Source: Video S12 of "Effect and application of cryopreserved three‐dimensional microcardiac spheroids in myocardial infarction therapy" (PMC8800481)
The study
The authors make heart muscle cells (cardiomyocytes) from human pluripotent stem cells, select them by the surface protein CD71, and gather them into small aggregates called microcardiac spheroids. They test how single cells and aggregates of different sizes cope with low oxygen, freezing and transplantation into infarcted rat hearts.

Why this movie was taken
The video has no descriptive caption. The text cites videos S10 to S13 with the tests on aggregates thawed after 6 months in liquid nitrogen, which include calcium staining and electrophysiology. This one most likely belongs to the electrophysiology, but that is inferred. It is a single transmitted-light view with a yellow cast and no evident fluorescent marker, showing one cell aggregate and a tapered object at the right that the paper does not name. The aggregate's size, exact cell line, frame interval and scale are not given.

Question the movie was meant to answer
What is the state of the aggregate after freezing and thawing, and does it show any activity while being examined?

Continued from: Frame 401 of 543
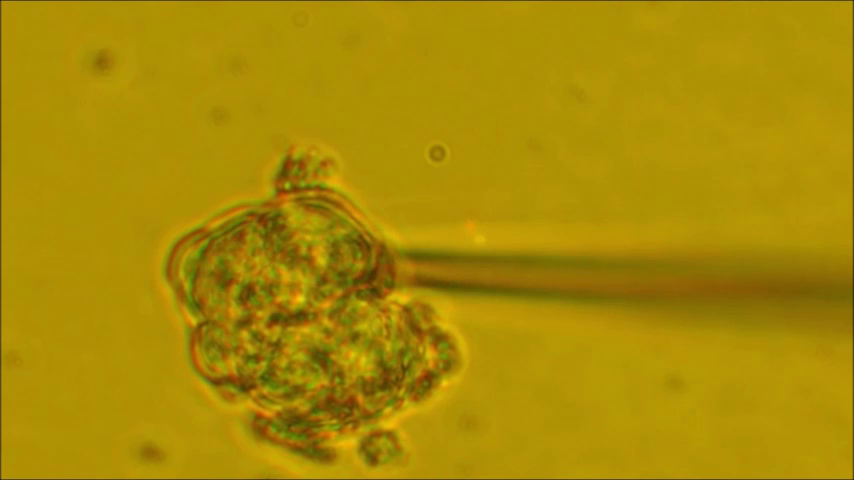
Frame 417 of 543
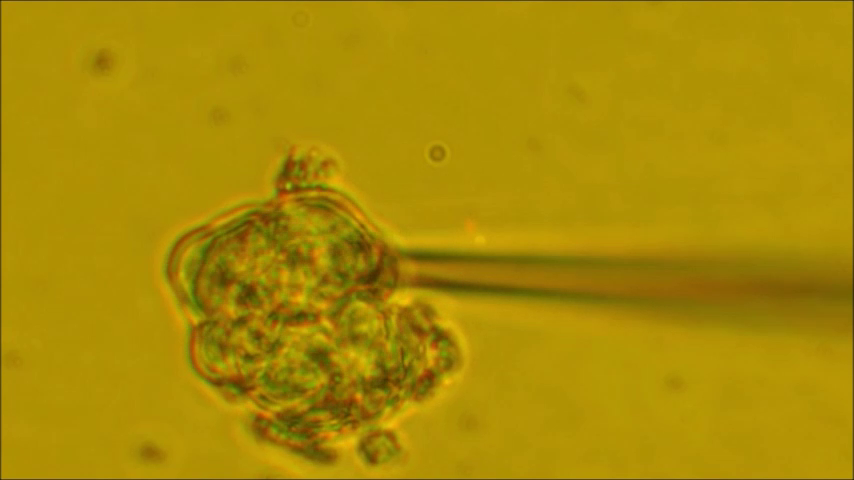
The cardiomyocytes probably beat again and are relaxing at the current frame. They rest until frame 411; at 412 both lobes move at once. By 414 to 416 the upper lobe's flanks have slid toward the cleft by nearly 3% of the mass's length, the clinging cells of the lower lobe have moved toward the upper lobe, and a rounded cell just under the cleft near the probable pipette is distinct. At 417 most of the displacement has reversed, though the rounded contours are still fading.

The two lobes drawing together is what coupled cells would show as calcium engages their sarcomeres. The upper lobe moves at least as far as the lower one, although the contours change most visibly in the lower lobe.

This onset falls 69 frames after the last, close to two of the usual intervals of about 35 to 43, with no beat between. That fits a pacemaker that kept its timing while one beat failed, though a simple pause is equally possible.

The pipette, now nearer focus, rests at the upper lobe's margin without moving, so a fresh mechanical trigger is unlikely; electrical pacing is not excluded. The lobe edge beside the tip shows no clear dimple, so contact is plausible and a membrane seal remains undemonstrated.

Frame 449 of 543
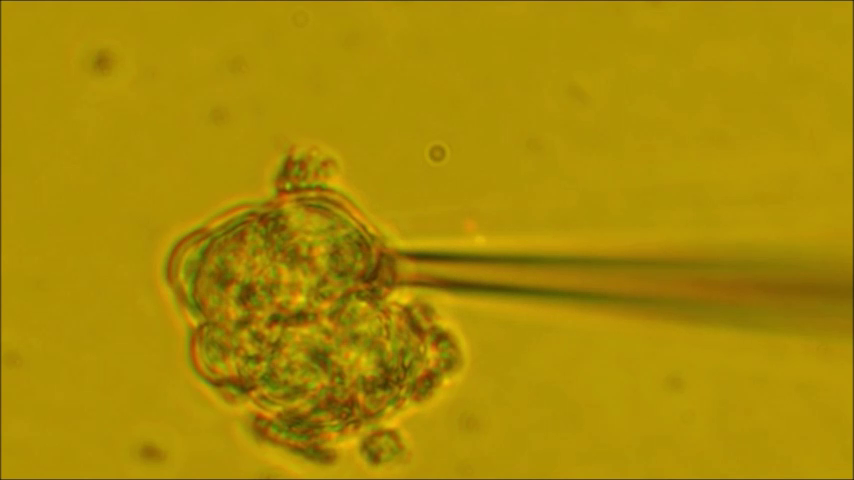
The cardiomyocytes probably finish relaxing from the last beat, rest, and begin another near the end. Most of the remaining displacement is gone by frame 420, and the rounded cell under the cleft loses its distinct contour by about 422 to 428, as sarcomeres releasing would allow. The cells then barely move until frame 447. At 448 the flank of the upper lobe starts to slide toward the cleft and the clinging cells of the lower lobe shift slightly outward, while the settled specks stay put. The movement is still small, under 1% of the mass's length, at the current frame.

This onset comes 36 frames after the last, close to the usual spacing, so it supports repeated pacemaking, although the familiar rounded contours are not yet clear.

The probable pipette sharpens gradually through the interval, suggesting a small further lowering, and otherwise keeps its place at the upper lobe's margin. No abrupt movement of it precedes the new beat, so a fresh mechanical trigger is unlikely; electrical pacing is not excluded. Contact looks plausible, but without a clear dimple a membrane seal remains undemonstrated.

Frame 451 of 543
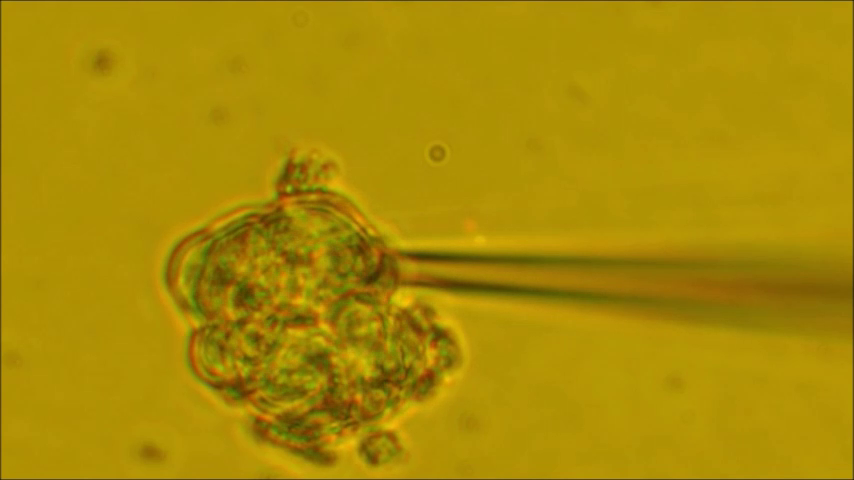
The cardiomyocytes are probably still shortening in the beat under way at frame 449, and the movement becomes full in these frames. The upper lobe's flanks have now slid toward the cleft by about 2% of the mass's length, and the clinging cells of the lower lobe move toward the upper lobe and outward. The rounded cell in the lower lobe, just below the cleft near the probable pipette, gains a clear contour, and a second rounded profile emerges at the opposite end of the cleft. The familiar contours are now present, so this is convincingly the same kind of beat as earlier.

Displacement that grows over successive frames, against specks that stay still, fits sarcomeres gathering force as calcium rises. The contours change most visibly in the lower lobe, but the upper lobe moves as far or farther. The outline keeps its shape because much of the sliding runs along it.

The pipette stays still at the upper lobe's margin, which again argues against a fresh touch as trigger; electrical pacing is not excluded. Relaxation has not yet begun.

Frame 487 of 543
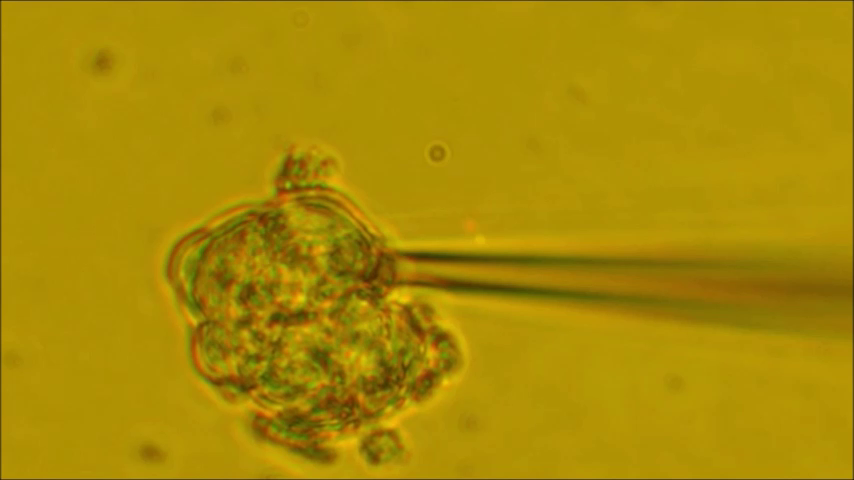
The cardiomyocytes probably relax from the beat that peaked at frame 451, then rest to the end of the interval. Most of the displacement has gone by frames 452 to 453, the rounded cell just below the cleft loses its clear contour within about six frames, and its neighbours settle by roughly frame 460. That completes another shortening and recovery in the same cells, as expected if falling cytosolic calcium lets the sarcomeres release and elastic recoil returns the cells to place. The release is fast and its last part slow, as in earlier beats.

The cells then keep their places up to the current frame. A slight coarsening of texture in the upper lobe after about frame 480 comes without any movement of either lobe, so it is image refresh and not a contraction. The current frame is 39 frames after the last onset, so the next beat is due.

The pipette holds still at the upper lobe's margin, and the lobes remain joined. Contact is plausible, but a membrane seal remains undemonstrated.

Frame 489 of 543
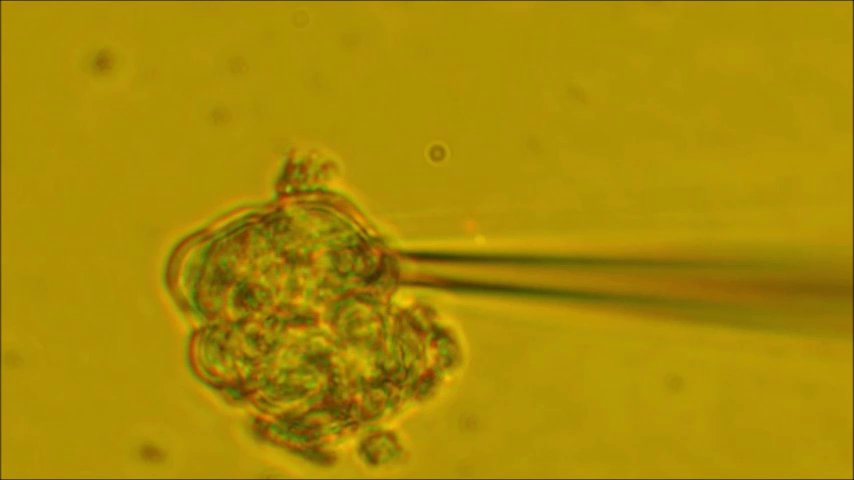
The cardiomyocytes probably contract again. They are at rest at frame 487; at 488, in a single frame step, the upper lobe's flanks slide toward the cleft by up to about 3% of the mass's length, the clinging cells of the lower lobe move toward the upper lobe, and the rounded cell just below the cleft regains its contour. The current frame shows the fullest movement, with rounded profiles also at the opposite end of the cleft and deeper in the lower lobe. Coupled cells drawing the two lobes together, as calcium engages their sarcomeres, would produce this.

Both lobes move in the same frame step, so the images do not show where excitation begins. The onset follows the last by 40 frames. Since frame 263 the intervals have been about 43, 37, 69, 36 and 40 frames, so the cells keep a fairly regular rhythm broken by one gap of nearly two cycles.

The still pipette argues against fresh touch, though electrical pacing is not excluded. Relaxation has not begun.

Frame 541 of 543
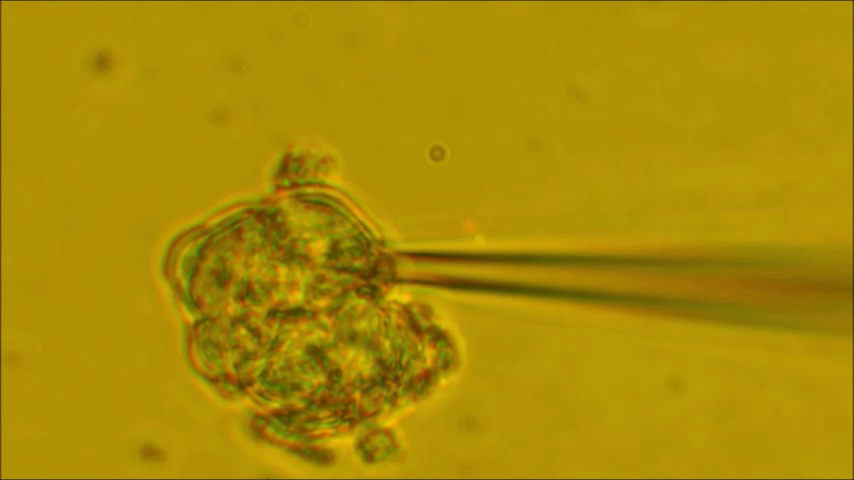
The cardiomyocytes probably relax from the last beat, are slowly displaced, and then beat once more. The cells return to rest by about frame 494. From about 505 to 523 most of the mass slides gradually away from the probable pipette by about 1% of its length, while the specks on the dish stay still. Slow, one-way movement of both lobes is not relaxation; a slight push by the tip, or slippage of a loosely attached mass, is more likely.

At frame 524 the cells move again, 36 frames after the last onset. By 526 to 528 rounded contours stand out beside the cleft and the mass is drawn back toward the tip, most at the clinging end of the lower lobe, by up to about 2 to 3% of its length. The cells recover by about 531 to 536, keeping the new offset. The timing and reversal fit another contraction. Its form differs, because the upper lobe no longer descends and the lower lobe comes up to it. That would follow if the tip now holds the upper lobe, so the cells pull against it, but this is a guess.

The cells next to the tip now meet the glass with no gap, and dark folds converge there, so contact is likely. The lobes stay joined. No membrane drawn into the tip and no voltage are visible, so a seal remains undemonstrated.

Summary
Cardiomyocytes beat when depolarisation admits calcium, calcium release engages the sarcomeres, and gap and cadherin junctions share the excitation and pull. Here the two joined lobes probably contract thirteen times. In each beat the cells leave their resting places within a few frames, both lobes move together, and most of the movement reverses within about five to eight frames. In the first twelve, the upper lobe's flanks slide toward the cleft by about 2 to 3% of the mass's length while the lower lobe's clinging cells move to meet them. Specks on the dish stay still, and the timing does not follow the regular image refresh, so compression or drift does not explain it. Calcium and voltage are not visible.

Onsets fall near frames 8, 43, 78 and 150, then, after a cut at 156, near 162, 193, 263, 306, 343, 412, 448, 488 and 524. Most are 31 to 43 frames apart. Three gaps, of 72, 70 and 69 frames, are close to two cycles and contain no beat.

The probable pipette appears beside the upper lobe at the cut, steps toward it at 306 to 314, and comes into focus from about 400. From 505 to 523 the mass slides slightly away from it, and the last beat draws the mass back toward the tip, so contact is likely by then. Shared shifts of cells, specks and pipette near 181 and 333 are nudges of the stage. The lobes stay joined throughout.

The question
The movie answers much of it. The aggregate, if it is a thawed one, keeps its two lobes, tight cleft and smooth borders from frame 1 to the end, so adhesion probably survived; membrane integrity and viability are not measured. It contracts repeatedly during examination, already before the pipette is near, so the beating does not depend on contact. Unseen electrical pacing cannot be excluded. Another video of the same paper, S13, shows a screen of regularly repeating action potentials with a slow climb before each upstroke. That supports reading the pipette as a recording electrode and the beats as spontaneous, but it may not come from this aggregate. No seal or trace is shown here. Without an unfrozen control, the movie cannot show whether freezing changed beating. In other work, thawed stem-cell-derived cardiomyocyte aggregates were contracting spontaneously five days after thawing (PMC12800097), and frozen and unfrozen cells contracted similarly (PMC7611364).

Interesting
First, the rhythm pauses three times for nearly two cycles. A pacemaker may keep its timing while one excitation fails to spread or to release enough calcium, or pacing may pause. Confidence is high that no contraction occurs in the gaps, low for the mechanism. The potentials displayed in S13 show no such gap, but the aggregate and moment may differ. Voltage recording together with video would show whether an action potential occurs in the gap; calcium imaging of both lobes would show whether release fails.

Second, beats before and after the pipette arrives have a similar pattern of movement and similar intervals. That could mean intrinsic pacemaking that tolerates handling. Confidence is moderate. Recording with stimulation off, then adding an If blocker such as ivabradine, would test one pacemaker mechanism.

Third, the last beat has a different form: the upper lobe, next to the tip, no longer descends, and the lower lobe is pulled up toward it. The tip may now hold the upper lobe, so that the junctions and matrix pass force across the cleft to it. Confidence is moderate for the change in form and low for the cause; the slide just before it could also have changed how the mass sits. Calibrated pipette steps with force and voltage recording, with and without a stretch-channel blocker such as GsMTx4, would test coupling and mechanically altered beating.

